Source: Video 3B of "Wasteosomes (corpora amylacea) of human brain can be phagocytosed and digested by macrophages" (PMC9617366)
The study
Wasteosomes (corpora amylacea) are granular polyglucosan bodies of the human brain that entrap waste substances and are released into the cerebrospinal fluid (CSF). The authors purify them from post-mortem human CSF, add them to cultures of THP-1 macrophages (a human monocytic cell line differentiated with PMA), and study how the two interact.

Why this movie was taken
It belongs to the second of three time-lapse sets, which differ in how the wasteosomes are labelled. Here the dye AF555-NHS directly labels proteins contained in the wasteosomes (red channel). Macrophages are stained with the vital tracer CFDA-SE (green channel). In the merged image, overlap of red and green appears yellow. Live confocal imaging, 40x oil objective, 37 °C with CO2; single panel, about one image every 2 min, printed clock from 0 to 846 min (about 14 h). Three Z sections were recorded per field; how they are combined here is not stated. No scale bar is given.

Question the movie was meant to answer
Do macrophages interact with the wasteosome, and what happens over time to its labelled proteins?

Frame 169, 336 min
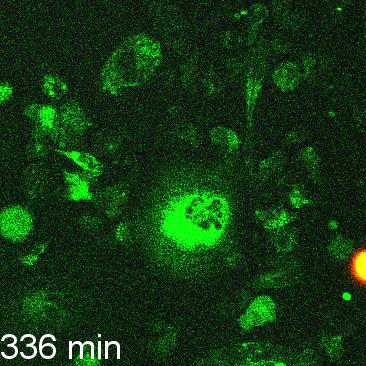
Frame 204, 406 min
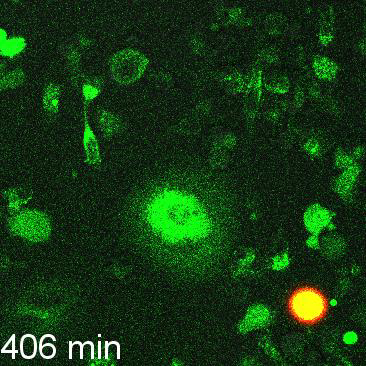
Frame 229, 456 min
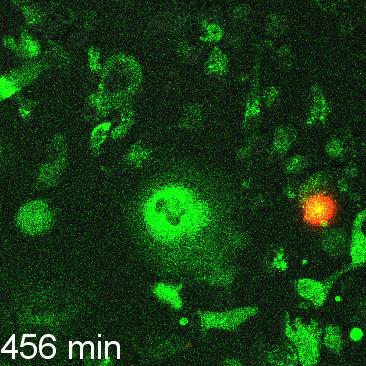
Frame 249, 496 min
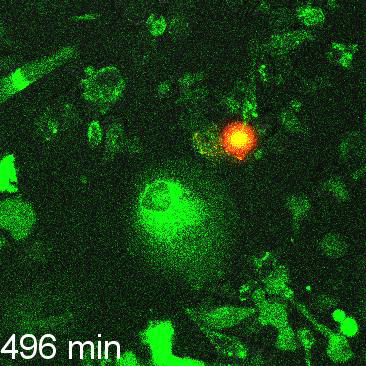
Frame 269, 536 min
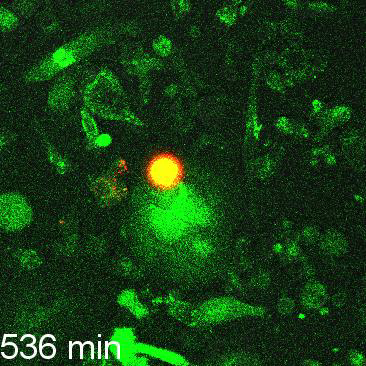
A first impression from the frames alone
One macrophage takes AF555-labelled protein from an unengulfed wasteosome and then leaves it. Seen: a dim granular cell touches the body from about 440 min and stays at its leading side as it travels. The cell gains AF555 grains at its margin by 496 min, is bridged to the body by a chain of grains at 526-534 min, and is separate with its grains at 536 min. The body stays round, with no cup around it. Known: macrophages can nibble targets too large to swallow. Inference: partial stripping of a non-cellular polyglucosan body could be an alternative to phagocytosis, releasing protein while leaving the carbohydrate core. Passive peeling of loosely bound labelled protein is the main rival.

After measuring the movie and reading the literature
Macrophage carries off labelled protein from a wasteosome
One macrophage clings to a brain wasteosome that it does not swallow, travels with it for about an hour and a half, gathers grains of its labelled protein and leaves with them; the authors show this very event in their Figure 3B, and whether the cell pulls the protein off or collects loose pieces is untested.

Wasteosomes are solid polyglucosan bodies loaded with waste protein. The first reader saw one macrophage take labelled protein from a wasteosome that it did not engulf, and proposed stripping as an alternative to phagocytosis.

What is missing comes first. The movie has no cell-free control, surface quench, inhibitor, full Z stack or carbohydrate label. It can show that label passes to a cell, not how, nor whether the grains lie inside it.

The observation holds, for one cell and one body. Dim granular green material touches the body from about 434-442 min and carries yellowish grains by 462-470 min. Red pixels around the body rise from a median of 34 to 224, on one side, and return to 47 once the cell has gone. A new control asked whether any green neighbour would look red: 20 of 61 contact sectors do so in frames 234-268, against 0 of 360 at all other times. A chain of grains joins cell and body at frames 264-268; they are apart at 536 min, and the red moves away with the cell. The body stays round with no lasting change in outline. The cell is on the leading side, but the body also travels without it, so towing is only a suggestion.

The interpretation is partly supported. Active erosion is the best reading, at about 65%. Shedding followed by collection is a real rival: a fragment leaves the body at frames 214-216 and drifts free, although green signal on that side means that even this was not clearly cell-free. Video 3A, with the same label, does not show removal at contact: only 1 of 414 contact sectors is red in frames 1-130, and the first red spot appears away from the body. With the ConA label, attached cells gain grains in Videos 2A and 2B. With PAS, transfer was not evident on sparse sheets. Loss from the body itself could not be measured, because it is saturated.

The finding is not new. Figure 3B prints this macrophage and this body from 508 to 556 min, and the text says that spots move to the macrophage and stay with it while the wasteosome is not entirely phagocytosed. The protein/carbohydrate contrast is also theirs, with its caveat. Nibbling of deformable targets and digestion of oversized ones are known. What is left is a modest caution: 'eroded' should not be read as active until shedding and grain location are tested.

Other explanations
(1) Passive shedding of loose labelled material, collected by a nearby or attached cell: about 28%. For: the bump that leaves the body at frames 214-216 and drifts as a free fragment, and Video 3A, where a red spot appears away from the body at frame 90, is absent at 91 and sits on a cell at 92. Against: the gain here is sustained, one-sided and ends in a bridge. Caution: green on the side of the bump was above the field (61-80 against 40 at frame 214), so that shedding was not clearly cell-free either.
(2) Another cell above or below, with grains in projection: about 4%. Against: cluster and cell leave together. No Z data to exclude it earlier.
(3) Display, bleed-through or halo: about 3%. Against: sector asymmetry, 0 of 360 red contact sectors at other times, persistence after separation.
(4) Digestive exophagy or mechanical nibbling: two sub-mechanisms of the main explanation that this movie cannot tell apart.

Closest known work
PMC9617366 (opened): the same event, movie and reading. Nothing central is left as new; only the timing, sector counts, leading-side position and the loose fragment are added here.
PMC12716991 (opened, passages): macrophages nibble deformable opsonised cells and vesicles, and it cites nibbling of targets too large to swallow; lipid-coated glass beads seemed never to be nibbled, so a solid polyglucosan body differs.
PMC4878183 (opened, passages): macrophages digest dead adipocytes, labelled with succinimidyl esters as here, at acidic contacts and internalise pieces; same logic, different target.
PMC4813320 and PMC12997214 (not opened, abstracts): extracellular digestion of aggregated LDL and, by microglia, of amyloid-beta aggregates too large to swallow.

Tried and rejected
A fixed-ratio red-pixel count was flooded by noise (about 230 pixels in every frame) and replaced by a smoothed ring and sector count. Body shrinkage: no lasting change, and clipping makes intensity useless. Red/green ratio after release: dropped, because its mask was selected for red. Cluster tracking beyond about frame 288 jumps between objects. Sector hits in Video 3A at frames 353-356 are false: the body is at or beyond the lower edge and the program had locked on to a grain-filled cell; counts for that movie after frame 130 are therefore not used. Video 3A as a clean second example of removal at contact: not supported. My earlier statement that the fragment at 214-216 came off with no clear cell was weakened by green on that side.

